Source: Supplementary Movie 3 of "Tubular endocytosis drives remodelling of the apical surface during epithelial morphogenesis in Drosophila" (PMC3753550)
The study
The authors film the apical (outer) surface of living early Drosophila embryos during cellularization, when the syncytial embryo is divided into about 6,000 cells, and test what endocytosis has to do with the shape of that surface.

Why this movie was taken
It is the dynamin-inactivation experiment. The embryo carries shibire ts, a temperature-sensitive allele of dynamin, a GTPase needed for endocytosis, and is filmed at the restrictive temperature, 32 °C; the paper compares it with wild type at 32 °C. GAP43::mCherry (white) marks the plasma membrane. TIRF microscopy lights only a thin layer next to the coverslip, so the view is face-on to the apical surface; the paper calls the membrane structures there villous protrusions. Single panel. The printed clock runs from 0.00 to 29.28 min, about 4 s per distinct frame (calculated). Many file frames are repeats. Scale bar 5 µm. Whether clock zero is exactly the temperature shift is not stated for this movie.

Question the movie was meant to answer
When dynamin is inactivated, what happens over time to the apical plasma membrane and its protrusions?

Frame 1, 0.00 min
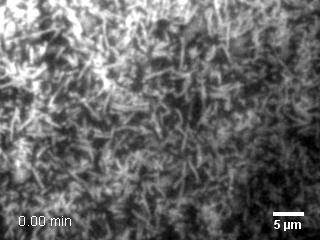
The apical plasma membrane of this embryo is thrown into a dense mat of villous protrusions, a large store of surface in a syncytium that is being partitioned into cells. During cellularization, membrane furrows grow down between the cortical nuclei. Each nucleus gains its own lateral membrane, while the outward-facing surface, known from other work to start out highly folded, flattens as the epithelium forms. Membrane can leave that surface by being drawn into the furrows or by endocytosis, in which dynamin assembles around the neck of a budding pit or tubule and uses GTP to cut it free. At 32 °C the shibire ts dynamin fails, so the experiment asks whether the surface can still remodel without that cut.

GAP43::mCherry, a lipid-anchored membrane marker, shows crowded, crossing finger-like strands, many 2–5 µm long, some bundled, with darker gaps where little membrane lies close to the coverslip. No cell outlines stand out through them. The villi probably lie bent over beneath the vitelline envelope, although a face-on view alone cannot exclude that some strands are inward tubules. The uneven brightness probably reflects contact and illumination rather than villus density. One frame cannot show whether dynamin has already failed.

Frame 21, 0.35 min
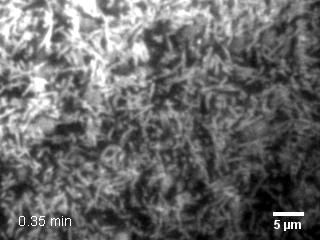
The villi are restless even though the membrane store as a whole holds steady. Over about 21 s, GAP43::mCherry strands reorient, cross new neighbours or drop from view within a few seconds. A few last longer: one straight strand, several micrometres long, stays traceable for roughly 10 s before its surroundings rearrange. Villous protrusions of younger fly embryos are rich in F-actin (PMC12839969), and a companion movie of this study follows EB1::GFP, a marker of growing microtubule ends, inside these protrusions. Turnover of either filament could drive some of the motion, while jostling under the vitelline envelope and cortical movement could sweep or bend the rest. Because TIRF sees only a thin layer, a strand that vanishes may simply have lifted away rather than retracted.

Locally, membrane gathers into a compact bright cluster within the mat late in the interval, perhaps bundled villi pressed closer to the coverslip. The mat neither thins nor flattens overall, and no cell borders emerge. Fast villus motion alone therefore does not show whether dynamin is working; that needs the slower change in total surface.

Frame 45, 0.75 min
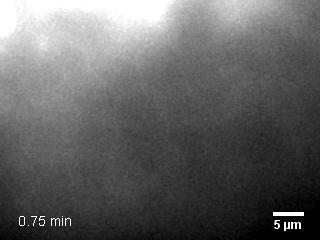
The villi keep rearranging without any net loss of surface until about 0.60 min, and then the view of them is lost. GAP43::mCherry strands still swing and cross within seconds. The compact membrane cluster noted earlier shifts and loosens, so it was probably a passing bundle rather than a lasting structure. Between about 0.45 and 0.55 min a membrane-poor gap, roughly 5 µm across, opens in the mat and remains at 0.60 min. Villi there may have been swept aside or lifted from the coverslip. A gap this local does not amount to apical flattening.

The disappearance of the villi by 0.75 min is almost certainly defocus, not collapse: at 0.65 min the same gaps and bright patches are still in place but blurred, and within seconds the whole field dissolves into diffuse glow. Retracting or internalising villi would hardly vanish everywhere so abruptly, least of all where dynamin is expected to be inactive. This moment therefore says nothing about dynamin's effect.

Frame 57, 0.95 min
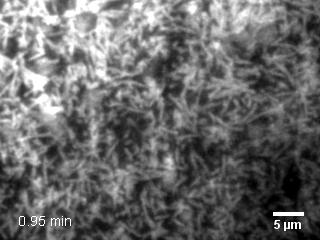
The villi were there all along. At 0.80 min broad patches of membrane signal return, and by 0.85 min the dense mat of crossing strands is back across the whole field. The embryo could hardly rebuild so many protrusions within a few seconds, so this recovery supports the earlier reading of defocus rather than collapse. The apical surface is still richly folded, with no cell outlines and no general flattening.

Once visible again, individual villi reorient within seconds, while some larger features last longer. A few membrane-poor gaps persist from 0.85 to 0.95 min. Two neighbouring GAP43::mCherry-rich patches, each a few micrometres wide, also persist, and one becomes more compact and angular. Nearby, a smooth rounded patch about 3 µm across becomes clearer. These could be villi packed tightly against the coverslip, small flat sheets or swellings of membrane; with such a brief view after refocusing, linking them to blocked dynamin would be premature.

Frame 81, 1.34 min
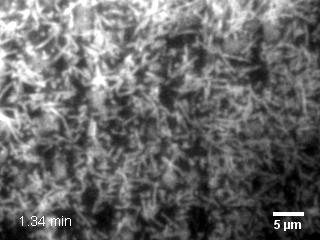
Two kinds of membrane structure now separate by how long they last. The two compact GAP43::mCherry-rich patches flagged earlier break up: by 1.00 min they loosen, from about 1.15 to 1.24 min one site looks like a splayed tuft of strands, and by 1.34 min it has largely dispersed. They were therefore probably bundled villi, not flat sheets. A new star-shaped focus with radiating strands then stands out nearby, so villi seem to gather and part repeatedly, perhaps through actin-driven bending and sticking between neighbours.

By contrast, several smooth, dimmer patches 2–4 µm across stay recognisable for most of the interval while villi rearrange around them, including a pair that changes outline only modestly. They could be bleb-like swellings or villus-free membrane pressed toward the coverslip. Blocked membrane retrieval might favour either, but that is a guess without the wild-type comparison. The mat remains dense, with shifting gaps and no cell outlines, so general flattening has not begun.

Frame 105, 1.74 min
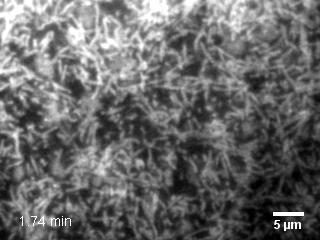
The embryo's apical surface is still rearranging its villi without using up the membrane store. The star-shaped focus of strands has dispersed by 1.44 min, which fits the earlier reading of passing bundles. One villus nearby holds a sharp bend from about 1.59 to 1.64 min, and by 1.74 min several long strands are curved. These protrusions therefore do not behave as rigid rods; weak or kinked filament cores, whether actin or microtubule, or pressure from the vitelline envelope, could explain the bending.

The smooth GAP43::mCherry patches remain the more stable element. Two neighbouring ones stay recognisable through 1.64 min while villi slide around them, then become smaller or less distinct by 1.74 min, so they are persistent but not fixed.

Between them and the centre, a membrane-poor area dotted with small puncta appears around 1.54 min and remains. The puncta may be villi seen end-on, short stubs or pits; TIRF cannot separate these. Dense villi elsewhere and the absence of cell outlines argue against general flattening.

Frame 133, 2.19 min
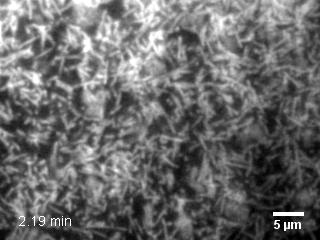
The villi are closing earlier gaps in the mat, so the apical surface is redistributing its membrane rather than flattening. The membrane-poor, punctate area left of centre is still open at 1.79 min, but short strands occupy much of it by about 1.9–2.0 min. Upright villi seen end-on may have tipped over, or neighbours may have swung in; no single punctum can be followed into a strand. Other gaps open elsewhere, and no cell outlines appear.

The long, curved strands of 1.74 min are less obvious by 2.19 min, but the villi as a whole are not retracting. Their traced length between crossings averages about 1.6 µm before and 1.7 µm after. Individual strands have more likely tilted, bent or slid under neighbours.

The smooth GAP43::mCherry patches also turn over, only more slowly. One lasts until about 2.09 min, then fades as a gap and strands take its place, while a neighbour becomes more distinct from 2.09 to 2.19 min. Swellings pressing against and leaving the coverslip would fit; a steady build-up caused by blocked endocytosis is not yet evident.

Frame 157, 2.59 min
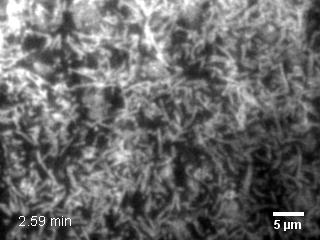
The villi keep regrouping over the same folded surface, while some of the smooth patches prove steadier than the last note suggested. One GAP43::mCherry patch, 3–4 µm across, stays in place throughout as villi beside it swing away and gaps open along its edge. A second, smaller patch becomes visible from about 2.39 min inside a gap that opened by 2.34 min, and is distinct by 2.54 min. It may be a swelling newly pushed toward the coverslip, or one uncovered when overlying villi moved aside. Whether blocked membrane retrieval feeds such swellings remains a guess.

Elsewhere, a compact bright cluster present until 2.44 min opens into branching strands and by 2.59 min forms a forked line roughly 10 µm long, probably several villi aligned and bundled rather than one growing villus. Many other villi look long and curved, yet traced length across the field is unchanged from 2.19 min, so the mat is neither growing nor retracting its villi measurably. Without cell outlines or lasting villus loss, flattening is still not evident.

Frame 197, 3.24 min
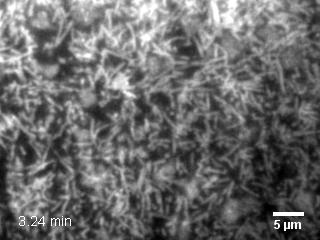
The embryo's apical surface keeps its store of villi while the smooth membrane patches change in size and visibility. The large GAP43::mCherry patch that lasted through the previous interval remains clear to 2.79 min, becomes faint and crossed by strands by 2.94 min, and at 3.24 min a smaller rounded patch, 2–3 µm across, lies at nearly the same site. The swelling may have shrunk or partly withdrawn from the coverslip, though a new one cannot be excluded. The smaller patch in the nearby gap is obscured around 2.94 min, then shows again, so overlying villi probably hide some patches without removing them. Other patches are visible toward the opposite side from about 3.04 min; this is not yet a clear build-up from blocked endocytosis.

The forked line breaks up by 2.79 min, confirming a transient bundle. Many villi then look straighter, some lying roughly parallel around 3.04–3.14 min, perhaps through shared tilt or contact between neighbours. The surface has not flattened.

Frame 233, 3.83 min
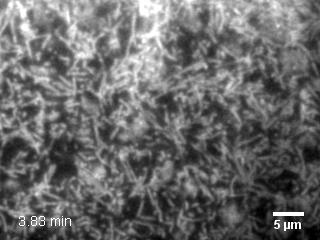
The embryo's villi keep turning over around smooth membrane patches with different lifetimes, and total apical folding does not visibly fall. The compact villus cluster near a rounded patch opens into roughly parallel strands by 3.34 min, again behaving as a passing bundle. The patch beside it, about 3 µm across, stays traceable to 3.83 min with modest shifts in outline while villi swing past, so it is more likely one continuous structure than a series of chance villus clumps.

A neighbouring GAP43::mCherry patch spreads to 4–5 µm by 3.34 min, then gives way to strands and puncta by 3.54 min. Another, near the middle, becomes clear by 3.54 min and remains. Swellings that press against the coverslip and withdraw would fit; a net gain from failed membrane retrieval is still unproven.

Membrane-poor gaps open among the villi nearby by 3.54 min and persist, but the mat stays dense elsewhere and no cell outlines appear. Local villus displacement therefore explains them better than flattening.

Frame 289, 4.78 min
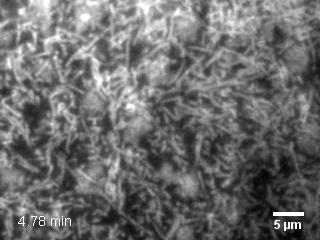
The embryo's apical surface now shows more of its smooth membrane patches as lasting features, while the villi between them keep turning over. One GAP43::mCherry patch, small and angular at 3.83 min, is crossed by strands at 4.18 min, then shows as a rounded 3–4 µm area from 4.33 min onward, partly masked only around 4.48 min. Several other patches, including a neighbouring pair, stay near their sites for most of the interval. One reaches 4–5 µm by 4.33 min but is shrunken at 4.63 min and mostly replaced by strands at 4.78 min, so growth is not one-way. Each patch might lie over a nucleus or forming cell, but that is a guess: at roughly 8 µm between nuclei (PMC8641897) this field should hold about thirty, more than the patches seen, and no outlines show.

Short rods and puncta stand out around 4.18–4.33 min and longer strands by 4.78 min, yet traced villus length is the same at both times, so tilt or crowding explains the look better than retraction. The earlier gaps partly fill while another opens by 4.48 min, so dense folding persists without flattening.

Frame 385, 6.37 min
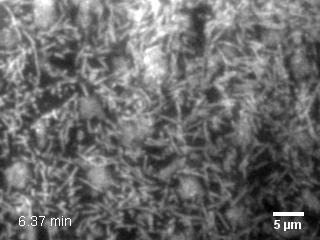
The embryo's smooth membrane patches now look tied to recurring sites, while the villi around them remain dense and mobile. One GAP43::mCherry patch beside the left-hand gap is distinct at 5.58 min, gives way to strands at 6.13 min, and is a clear 3–4 µm disc at nearly the same site by 6.37 min. Two others nearby reappear or persist in place, changing outline. Repeated contact of a surface bulge with the coverslip, or masking by passing villi, explains this better than random membrane clumps. A dome over each forming cell is a guess, and steady growth from blocked endocytosis is still not shown.

The large membrane-poor gap persists through 5.58 min, then villi partly refill it and elongated gaps remain nearby, their edges dotted with puncta. Many villi at 6.37 min appear as short, separate rods, yet one curved strand about 9 µm long is traceable from 6.13 min, so general shortening is not established. The slight blur at 5.83 min is focus. No flattening or cell outlines have appeared.

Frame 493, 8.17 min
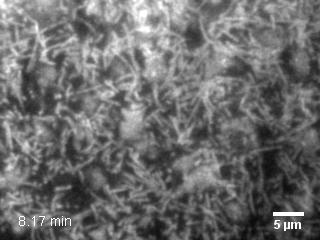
The embryo's villi keep turning over around smooth patches that mostly hold their sites, and the folded membrane store has not visibly shrunk. The GAP43::mCherry disc beside the left-hand gap stays traceable to about 7 min, then grows faint and partly masked. A neighbour becomes clear by 6.97 min and is still recognisable at 8.17 min, and the central patch sharpens again.

A lower patch, compact through 7.57 min, loosens by 7.87 min and becomes a ragged area 6–8 µm wide, streaked with strands. A swelling may have spread against the coverslip, or villi may have bunched over it; widening alone does not show membrane accumulating because endocytosis is blocked.

On the left, puncta and short rods dominate until about 7 min, then villi fan out and longer strands cross, again favouring tilt over lasting shortening. A few bright spots, about 1 µm across, at 7.87 min are gone by 8.17 min; their identity is unclear. Gaps shift, but neither flattening nor cell outlines appear.

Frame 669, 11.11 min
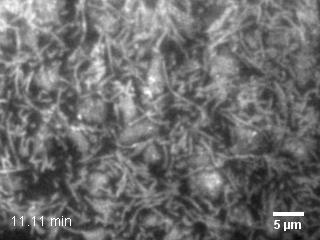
The embryo's apical surface keeps both its villi and its smooth membrane patches, and several patches now prove to last for minutes while changing shape. The central GAP43::mCherry patch is traceable to at least 10.61 min. A neighbour, faint and under 3 µm across at 8.17 min, sharpens by 9.16 min and is 4–5 µm wide by 10.11 min, staying distinct to 11.11 min. Bulges pressing more firmly against the coverslip, or shedding overlying villi, could explain this; excess membrane from blocked endocytosis remains a guess, because the central patch narrows by 11.11 min and a leaf-shaped area about 6 µm long, edged by strands, lies beside it.

The ragged lower patch becomes rounded by 9.16 min, grows indistinct, then is compact and bright by 10.61 min, so its earlier spread was not lasting growth.

Villi converge into bright tufts at 10.11–10.61 min that disperse again. Many look long and curved at 11.11 min, with one looped strand at 9.61 min, suggesting flexibility rather than proven elongation. Flattening and cell outlines remain absent.

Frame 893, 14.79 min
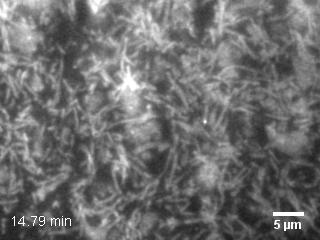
The embryo's villi lie straighter in places without becoming measurably shorter. Long, curved strands, including one about 10 µm long at 11.70 min, become less conspicuous from about 12.35 min, and many villi toward the left and below look like separate, often parallel rods. Across the field, however, their traced length between crossings stays at about 1.7 µm from 11 to 15 min. Neighbours probably tilt or align together within the thin TIRF layer; the apical surface is not resorbing its protrusions at a detectable rate.

Villi also gather repeatedly at one site: GAP43::mCherry clusters form there by 12.35 min, split in two at 13.55 min, and become a star-shaped focus by 14.79 min, so sticking or convergence may recur at preferred places.

The lower smooth patch rounds up to about 5 µm at 12.95 min, then shrinks as strands cross it, while another widens toward the right by 14.19 min. Patches thus still come and go without proven accumulation. Wider gaps near the edges of the view refill partly, and neither general flattening nor cell outlines appear.

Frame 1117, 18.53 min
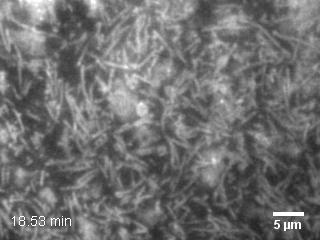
The embryo's villi keep their length and, if anything, look slightly longer. Traced length between crossings averages about 1.75–1.78 µm from 16 to 18.8 min, only a few per cent above the 1.7 µm of earlier minutes, which is too little to prove growth. Toward the left, puncta and short rods are prominent at 16.68 and 17.93 min, but by 18.53 min longer strands fan across the same area, and elsewhere some reach roughly 8–10 µm. Villi tipping into and out of the TIRF layer would fit this local swing.

The recurring villus cluster sits beside a smooth GAP43::mCherry patch. Its star opens into a looser tuft by 16.04 min, the patch is exposed and about 5 µm wide at 17.28 min, partly obscured at 17.93 min, and clear again at 18.53 min. Villi probably gather against or over a surface bulge there. A rounded spot under 2 µm wide, with a brighter rim, appears beside it; it could be a small bleb, a looped villus or an uncut membrane invagination.

The lower patch also persists, while one farther right broadens then fades. Blocked dynamin might help retain this folded surface, but this movie alone cannot establish that. Flattening is still absent.

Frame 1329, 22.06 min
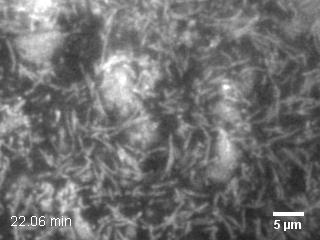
The embryo's smooth membrane patches are becoming more prominent while villi still fill much of the surface between them. The patch beside the recurring villus cluster is crossed by bright tufts until 19.72 min, then stays broad and GAP43::mCherry-rich from 20.27 min, reaching roughly 6 by 9 µm. The patch next to the upper-left gap widens from about 5 to 7 µm, and the lower right-hand one sharpens from 20.27 min. Several bulges pressing closer to the coverslip together would fit, as would villi moving off them. Added membrane from failed retrieval is possible but unproven, since brightness also follows contact. Focus is lost across the field for a few seconds at 20.57 min, but the patches are already broad just before it, so refocusing did not create them.

The small rimmed spot of 18.53 min is not recognisable by 19.12 min, so it was probably a passing loop or bleb rather than a stable uncut invagination.

To the left, a long curved bundle at 19.12 min gives way to puncta and short rods, and gaps stay open between patches. Curved villi persist on the right, so the surface has rearranged without general flattening.

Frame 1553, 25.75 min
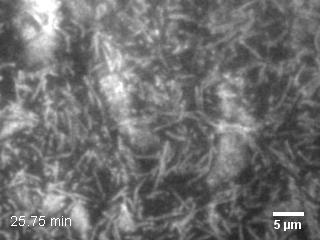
The embryo's surface membrane is gathering into fewer, larger domains, even though each smooth patch still swells and shrinks. Only five to eight GAP43::mCherry-rich areas above 5 µm² now stand out, against ten or more before 20 min. The largest covers 50–60 µm² rather than 15–30 µm², and the overall layout holds better from minute to minute. The patch beside the recurring villus cluster narrows by 23.31 min and is about 4 µm wide at 25.75 min, with strands converging above it. The upper-left patch stays rounded to 23.90 min, then is partly hidden by bright strands. The lower right-hand one widens to about 8 µm at 23.31 min before becoming narrower and dimmer.

Changes this far out of step suggest local pressing and withdrawal of bulges, or masking by villi. The net consolidation could mean firmer contact with the coverslip, local smoothing, or membrane retained because endocytosis is blocked; the movie cannot separate these.

Bright strands gather repeatedly along the upper edge of the lower right-hand patch from 22.66 min, probably villi pushed together where the bulge meets its surroundings. A smaller patch below the villus cluster stays rounded, with a long villus curving under it from about 23.8 min. Between patches, long villi persist, without general flattening or visible cell outlines.

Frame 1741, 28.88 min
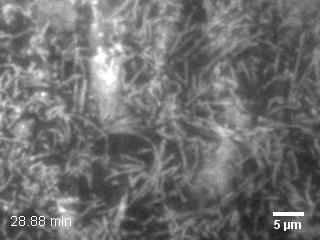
One smooth patch now appears to withdraw from the coverslip and leave a hole in the mat. The patch below the recurring villus cluster is rounded and bright until about 26.4 min, then fades inside a ring of curved villi and is dark by 27.04 min. It glows faintly again at 27.14–27.24 min, and from about 27.4 min its site is an oval membrane-poor gap about 7 µm wide. GAP43::mCherry signal there, relative to the rest of the field, falls by about a third from 25.75 to 28.5 min. Villi keep curving around the site as it darkens, so the surface has more likely sunk out of the TIRF layer than been internalised. This strengthens the reading of the patches as bulges that press on the coverslip and retreat.

The lower right-hand patch recovers to a rounded 8–9 µm by 27.84 min, with villi curving around its rim, then becomes dim and crossed by strands by 28.88 min. The upper-left patch shrinks until strands replace it.

Villi remain dense elsewhere and no cell outlines appear; the blur at 27.34 min is focus. In the study's wild-type movie with the same marker, temperature not stated, villi are still dense at 30 min and thin mainly after about 40 min, so persistence here does not yet implicate dynamin.

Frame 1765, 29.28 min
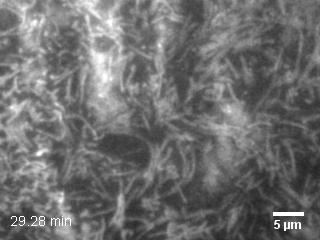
The embryo's apical surface ends the movie still covered in mobile villi, with no general flattening or cell outlines, but with its membrane unevenly spread between broad smooth domains and open gaps. This fits a surface that cannot retrieve membrane when dynamin is inactive, but a wild-type embryo at 32 °C and the same stage is still needed.

In these last 24 s, the gap left where a smooth patch withdrew clears of strands and becomes a smooth oval, about 8–9 µm wide and 4 µm high, with villi curving along its rim. The surface there has probably dipped, leaving a fluid pocket beneath the vitelline envelope with villi still bent around it; loss by internalisation would not explain the curved border. A smaller rounded gap, about 3 µm wide, opens by 29.23 min above the patch at the recurring villus cluster, as its bright GAP43::mCherry cluster loosens into streaks. Beside it, a few straight, parallel villi stay traceable almost throughout, so some villi are steadier than their neighbours. The lower right-hand patch brightens to 29.13 min, then dims and breaks up, one more swing of a bulge or of the villi over it.

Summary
During cellularization, the embryo partitions its cortex into cells while its outer membrane, which starts highly folded, flattens. Membrane can leave that surface through the furrows or by endocytosis; protrusions are reported to be cleared through dynamin- and Rab5-dependent endocytosis later in cellularization (PMC12839969). Here, at 32 °C, shibire ts should disable dynamin's cut.

GAP43::mCherry shows a mat of villi at 0.00 min that is still present at 29.28 min. Villi swing, cross and bundle within seconds, yet their traced length between crossings stays near 1.7–1.8 µm throughout. The losses from view near 0.75 and at 20.57 min were defocus.

Smooth membrane patches last longer, often minutes, and recur near the same sites. Before 20 min the membrane-rich areas are many and small; from about 20 min they become fewer, larger (up to 50–60 µm²) and steadier. One patch fades after 26.4 min and leaves a villus-rimmed oval gap. No cell outlines appeared.

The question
The movie answers this partly. Villous protrusions persist at the restrictive temperature, mobile and undiminished in length, with no general flattening, while the membrane consolidates into larger smooth domains and gaps. Villus contrast falls by nearly half, which bleaching or haze could cause, so some thinning cannot be excluded.

Persistence fits failed dynamin-dependent retrieval but does not establish it. In the study's wild-type movie (temperature not stated), villi lengthen until about 27 min, are still dense at 30 min, shorten and thin by 40–45 min, and give way to smooth membrane with outlines by 47–52 min. Half an hour of persistence is therefore decisive only if this embryo started later or developed faster at 32 °C. A stage-matched wild type at 32 °C, an endocytosis readout and furrow depth are needed.

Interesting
1. Smooth patches recur (4.78, 14.79, 22.06 min) and consolidate after about 20 min. Consolidation is measured; its cause is open: firmer contact, local flattening or retained membrane. One patch per cell is unlikely, since the field should hold about thirty nuclei. Side views with nuclei marked, in shibire ts and wild type, would decide.

2. Villi bend, yet repeatedly converge into tufts beside one patch (14.79, 28.88 min). Similar tufts appear in the wild-type and EB1 movies, so they need not reflect dynamin loss. The study follows EB1 inside protrusions, so actin and microtubule disruption should both be tried.

3. A smooth patch turns into an oval gap, 8–9 µm wide at 29.28 min, while villi stay curved around it. A bulge that sank from the coverslip is likely; membrane loss is less so. Confocal depth sections with a dye in the perivitelline fluid would decide.

